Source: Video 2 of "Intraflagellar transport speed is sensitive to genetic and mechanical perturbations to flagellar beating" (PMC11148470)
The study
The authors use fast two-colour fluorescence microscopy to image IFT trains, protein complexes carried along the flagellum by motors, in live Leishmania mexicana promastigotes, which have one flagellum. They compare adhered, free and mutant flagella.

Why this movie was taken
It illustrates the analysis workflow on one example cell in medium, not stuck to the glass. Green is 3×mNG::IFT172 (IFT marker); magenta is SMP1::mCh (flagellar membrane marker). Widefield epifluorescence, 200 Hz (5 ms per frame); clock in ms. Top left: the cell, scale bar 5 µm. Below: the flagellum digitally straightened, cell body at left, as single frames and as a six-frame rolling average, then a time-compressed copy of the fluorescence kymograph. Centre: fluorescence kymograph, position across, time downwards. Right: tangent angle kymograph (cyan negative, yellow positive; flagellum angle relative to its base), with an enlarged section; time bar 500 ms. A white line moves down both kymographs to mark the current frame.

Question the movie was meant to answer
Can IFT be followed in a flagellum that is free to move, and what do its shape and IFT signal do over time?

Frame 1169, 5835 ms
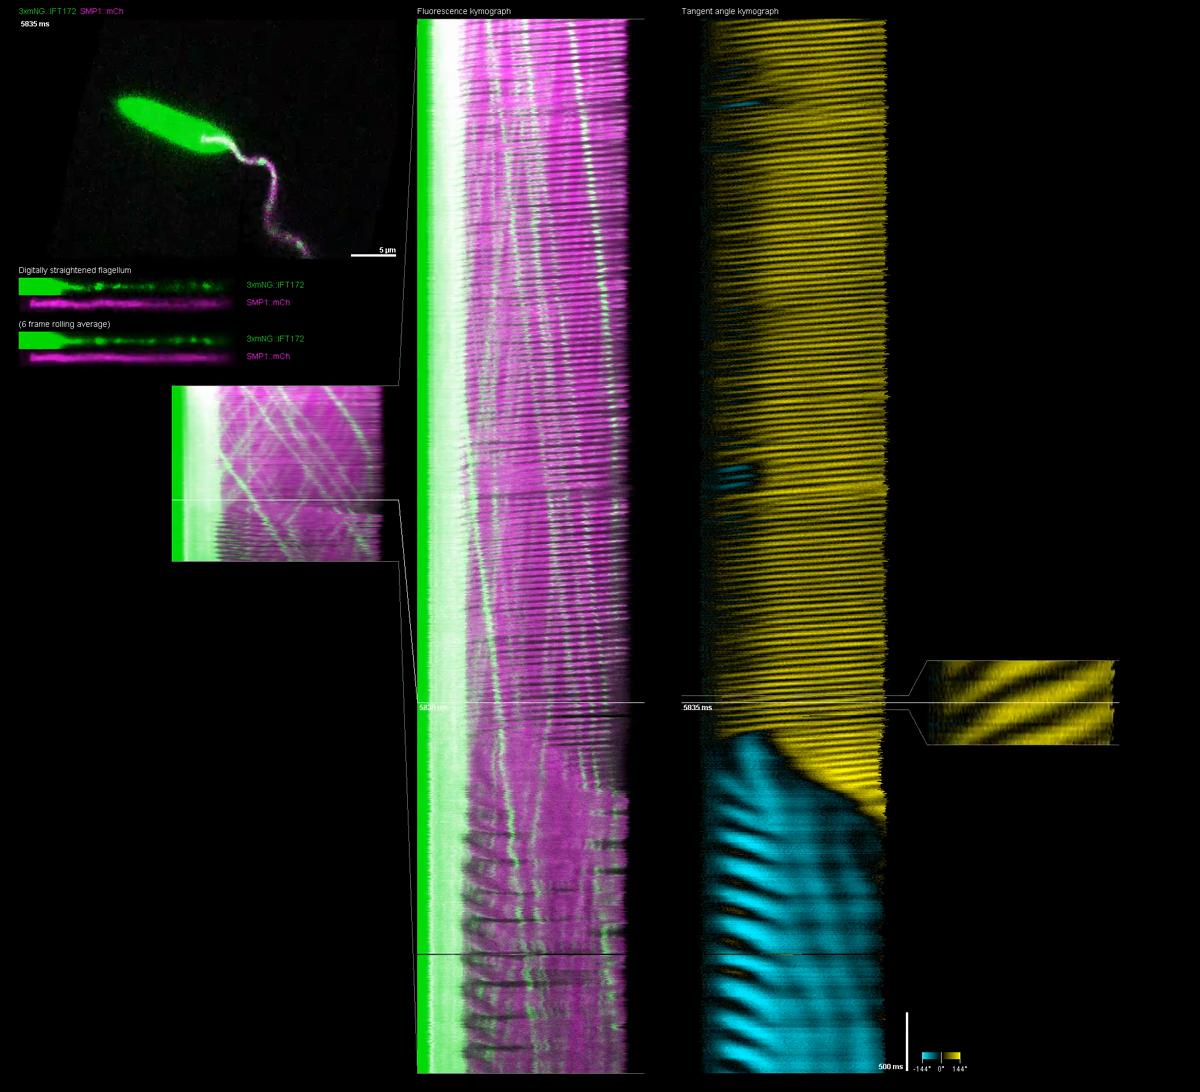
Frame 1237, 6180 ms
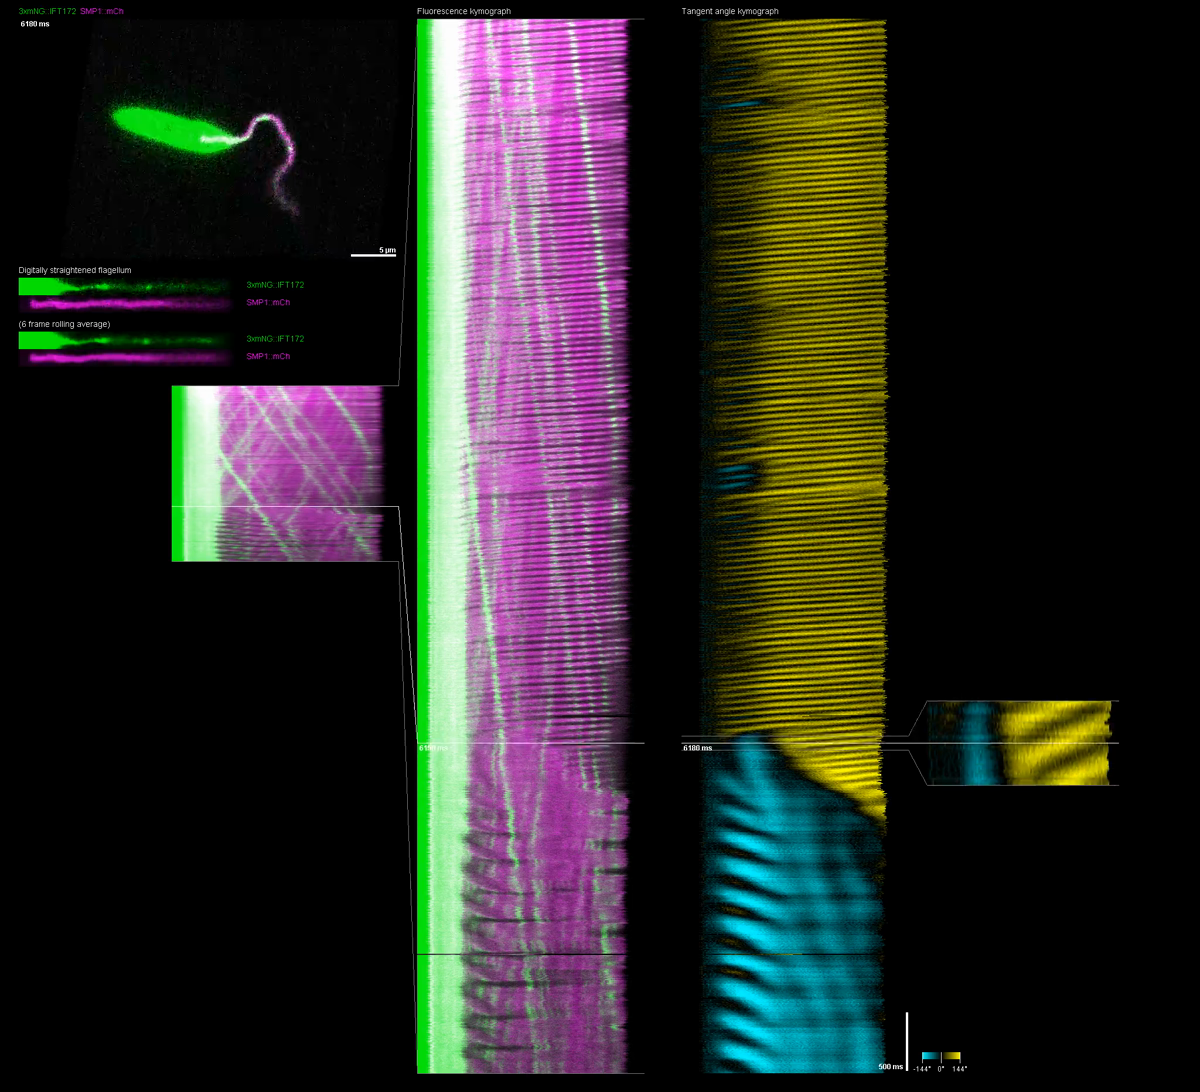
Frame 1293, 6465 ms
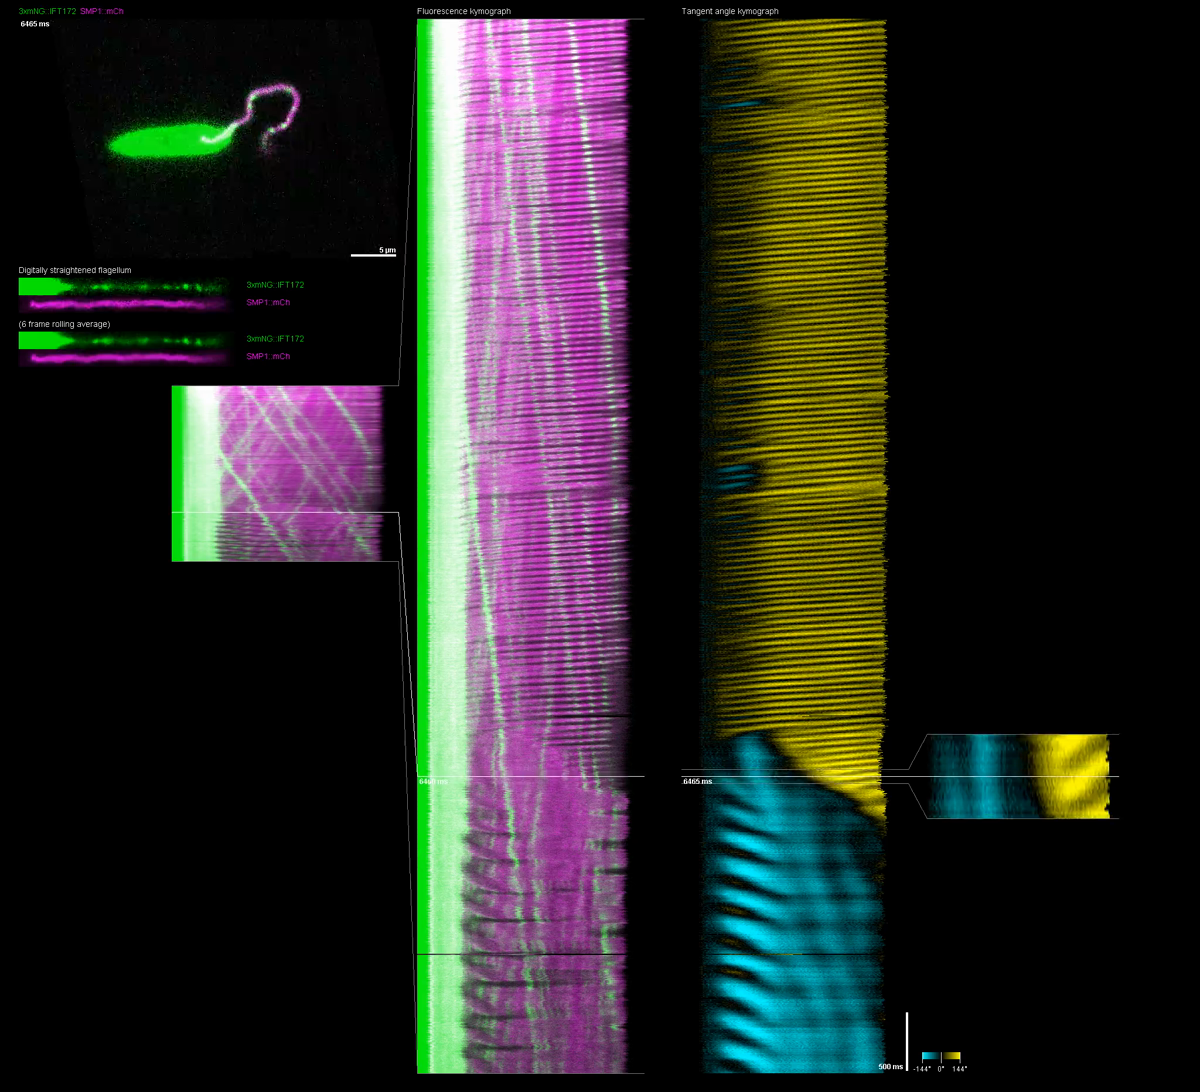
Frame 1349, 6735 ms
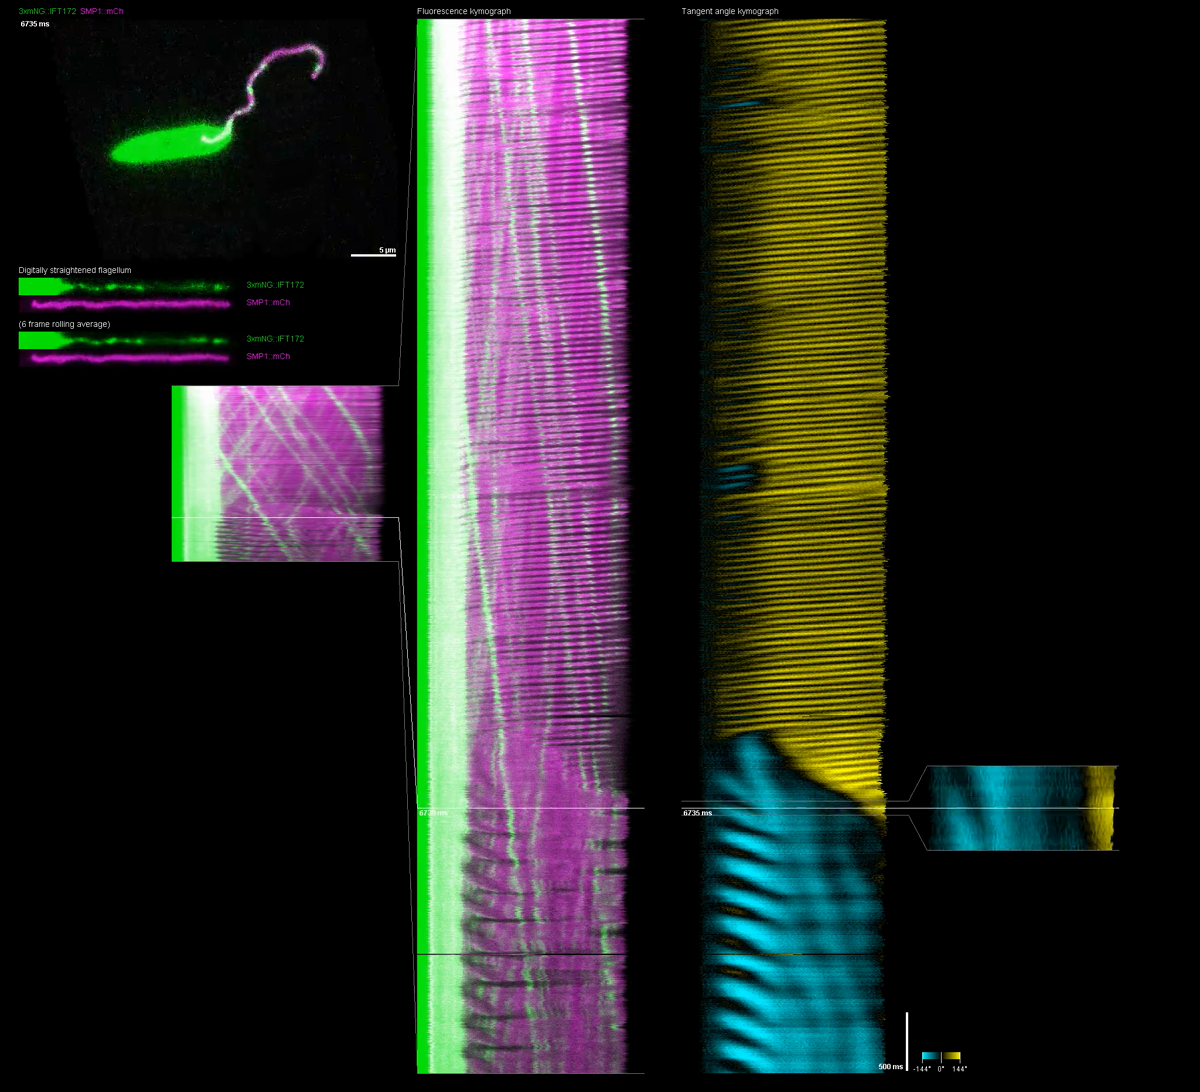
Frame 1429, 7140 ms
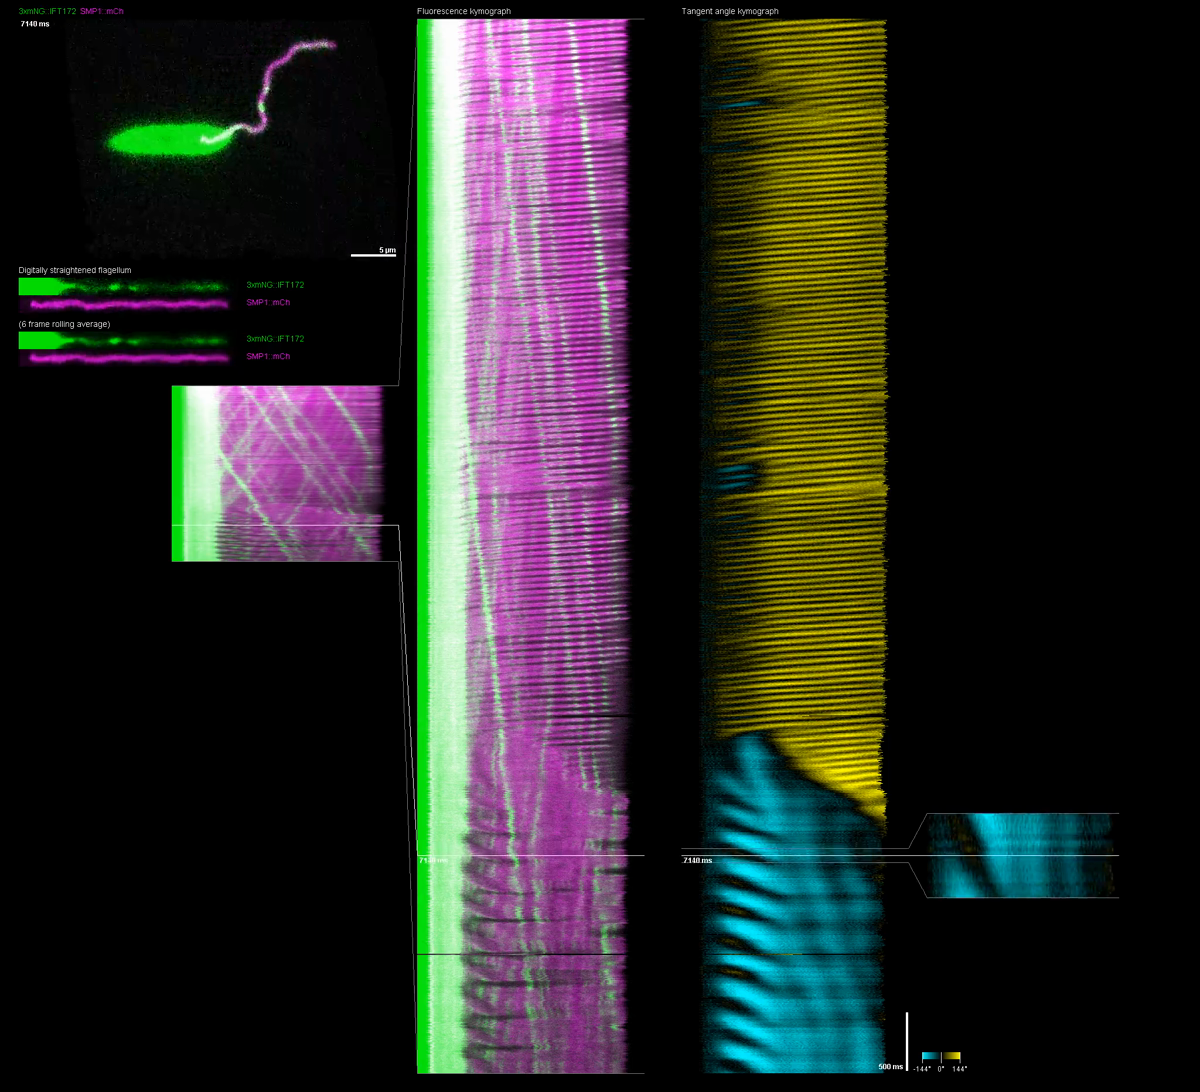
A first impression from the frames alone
The mode switch spreads as an accelerating front that starts near the base and overruns the distal beat. Seen: a negative bend appears near the base at about 6.1 s, stays in place, and its limit moves steadily tipward, reaching the tip by about 6.9 s. Its edge curves in the kymograph, at roughly 10-13 µm/s first and about 25 µm/s later. Known: Leishmania can switch from tip-to-base to base-to-tip beating, and a stalled tip-to-base wave has been described as a first stage. Inference: the front is far faster than IFT (about 1-2 µm/s) and slower than the waves (about 140 µm/s). That argues against delivery by IFT trains and against simple riding on the waves. A diffusing second messenger would normally slow with distance, so acceleration points more to mechanical spread, a self-amplifying signal, or weaker resistance as the beating tip shortens. The angle is cumulative, so the sign boundary is only a proxy for a front of dynein activity.

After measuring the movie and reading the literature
Reversed flagellar bend stalls, then sweeps tipward
In the one beat reversal filmed, a bend in the Leishmania flagellum stalled near the base and then swept to the tip in about half a second, a sequence already described in 2020, and one event cannot show that it truly accelerates.

The tests that would settle the cause (many switches, three-dimensional shape, altered load, cAMP or calcium imaging) cannot be run on these files, and one test I could run weakened my first explanation. Everything here is one switch in one cell; neither of two other movies has one.

A Leishmania flagellum normally beats fast from tip to base and sometimes changes to a slow asymmetric beat from base to tip. Here it goes from 17.5-18 Hz to about 4 Hz. I rebuilt the angle kymograph at 200 Hz and retraced the flagellum from the raw frames. At about 6.1 s a bend forms 7-8 µm along; its boundary reaches the tip by about 6.9 s, while fast waves persist only ahead of it. So the sweep is real.

The acceleration is less clear. The zero-angle edge rises from about 10 to 25-27 µm/s, but local curvature shows a near-stall, about 19 µm/s from 9 to 15 µm, 26 µm/s from 15 to 17.5 µm and 9.5 µm/s near the tip. The independent trace repeats the stall and the faster stretch but fails before the late slowing. Quadratic fits were preferred for curvature at 4 of 5 smoothings, which favours acceleration, but the stall is inside the fit and residuals are autocorrelated. Two of three proximal negative excursions did not spread.

The first reader is right that the front is far faster than IFT and slower than the fast waves. The step to mechanical or self-amplifying spread is untested. A plainer idea is that the front is the new slow beat's own leading bend. Ten later bends move at 24-31 µm/s, and L. donovani base-to-tip waves move at 22 µm/s. However, 0 of 8 later cycles could be followed beyond 11.5 µm, and the 4 Hz bending nearly vanishes by 12 µm, while the switch bend crosses that region; nearer the base all 8 same-sign bends were faster than the front's mean. I therefore hold this idea at about 45%.

The event itself is known. Wang et al. 2020 described the stalled and reversed wave, its gradual travel to the tip, the blocked distal waves and the proximal slow waves, and linked them to static curvature. The source paper's Fig. 3D appears to show this cell with one line for the switch; I found no front analysis in its text. What is left as new is the timing of a single event.

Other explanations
1. Progressive acceleration by mechanical spread, released load or a self-amplifying signal: about 25%. For: the 15-17.5 µm stretch is faster (25.6 against 19 µm/s) in both tracings; quadratic preferred for the ridge at 4 of 5 smoothings; later beats do not carry bends this far, so something specific to the switch may act distally. Against: speed is flat from 9 to 15 µm, falls to 9.5 near the tip, and the early rise is release from a stall; one event.

2. Separate spread of a static-curvature state, not a beat wave and not necessarily accelerating: about 20%. For: the later proximal beat decays by about 12 µm while the switch bend reaches the tip; Wang et al. favour static-curvature establishment. Not distinguishable here from the preferred reading.

3. Artefact of cumulative angle or of foreshortening as the main cause of the curved edge: about 8%. For: boundary and ridge differ in timing; distal defocus. Against: local curvature and steady traced length to 6.74 s. Out-of-plane motion is untested.

4. IFT delivery or free diffusion as the front itself: about 2%. IFT is about 2 µm/s and a square-root law fits poorly. A messenger as trigger is not excluded.

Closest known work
Nearest: PMC7595685 (Wang et al. 2020; opened, passages read; figures not viewable here). Same: L. mexicana, same switch, stalled and reversed tip-to-base wave, bend gradually moving to the tip, distal waves blocked, proximal slow waves, link to static curvature. Differs: no front speed or acceleration in the passages read. It also reports final base-to-tip waves that can run the whole flagellum; here later bends could be followed only to 9-11.5 µm.

PMC5110981 (Mukhopadhyay and Dey 2016; opened, passages read): base-to-tip waves at 4.07 Hz and 22.0 µm/s in cAMP-treated demembranated L. donovani. Steady beating in another species, not a switch.

PMC12637542 (2025 preprint; opened, passages read): switching incidence in dynein mutants; tip-to-base waves cannot override proximal curls. No front kinetics in those passages.

PMC11971395 (opened, passages read): proximal-distal asymmetries; no front.

PMC4924999 (not opened, abstract only): curvature control in Chlamydomonas.

Left as new: only single-event timing (stall about 0.15 s, then about 20 µm/s, uneven).

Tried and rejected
Linear and square-root front laws: disfavoured, descriptively. 
Zero-angle edge as the only front marker: mixes position with proximal bend growth; replaced by local curvature. 
Tracing artefact as sole cause: rejected by the independent trace and synthetic fronts. 
Claim that the front is simply the later beat's wave at matched speed: weakened by the position- and sign-matched test, so narrowed. 
Phase speed beyond 9 µm after the switch: poorly defined (values up to thousands of µm/s or negative at 9-12 µm), not used. 
Replication: no switch in Videos 1 or 3.

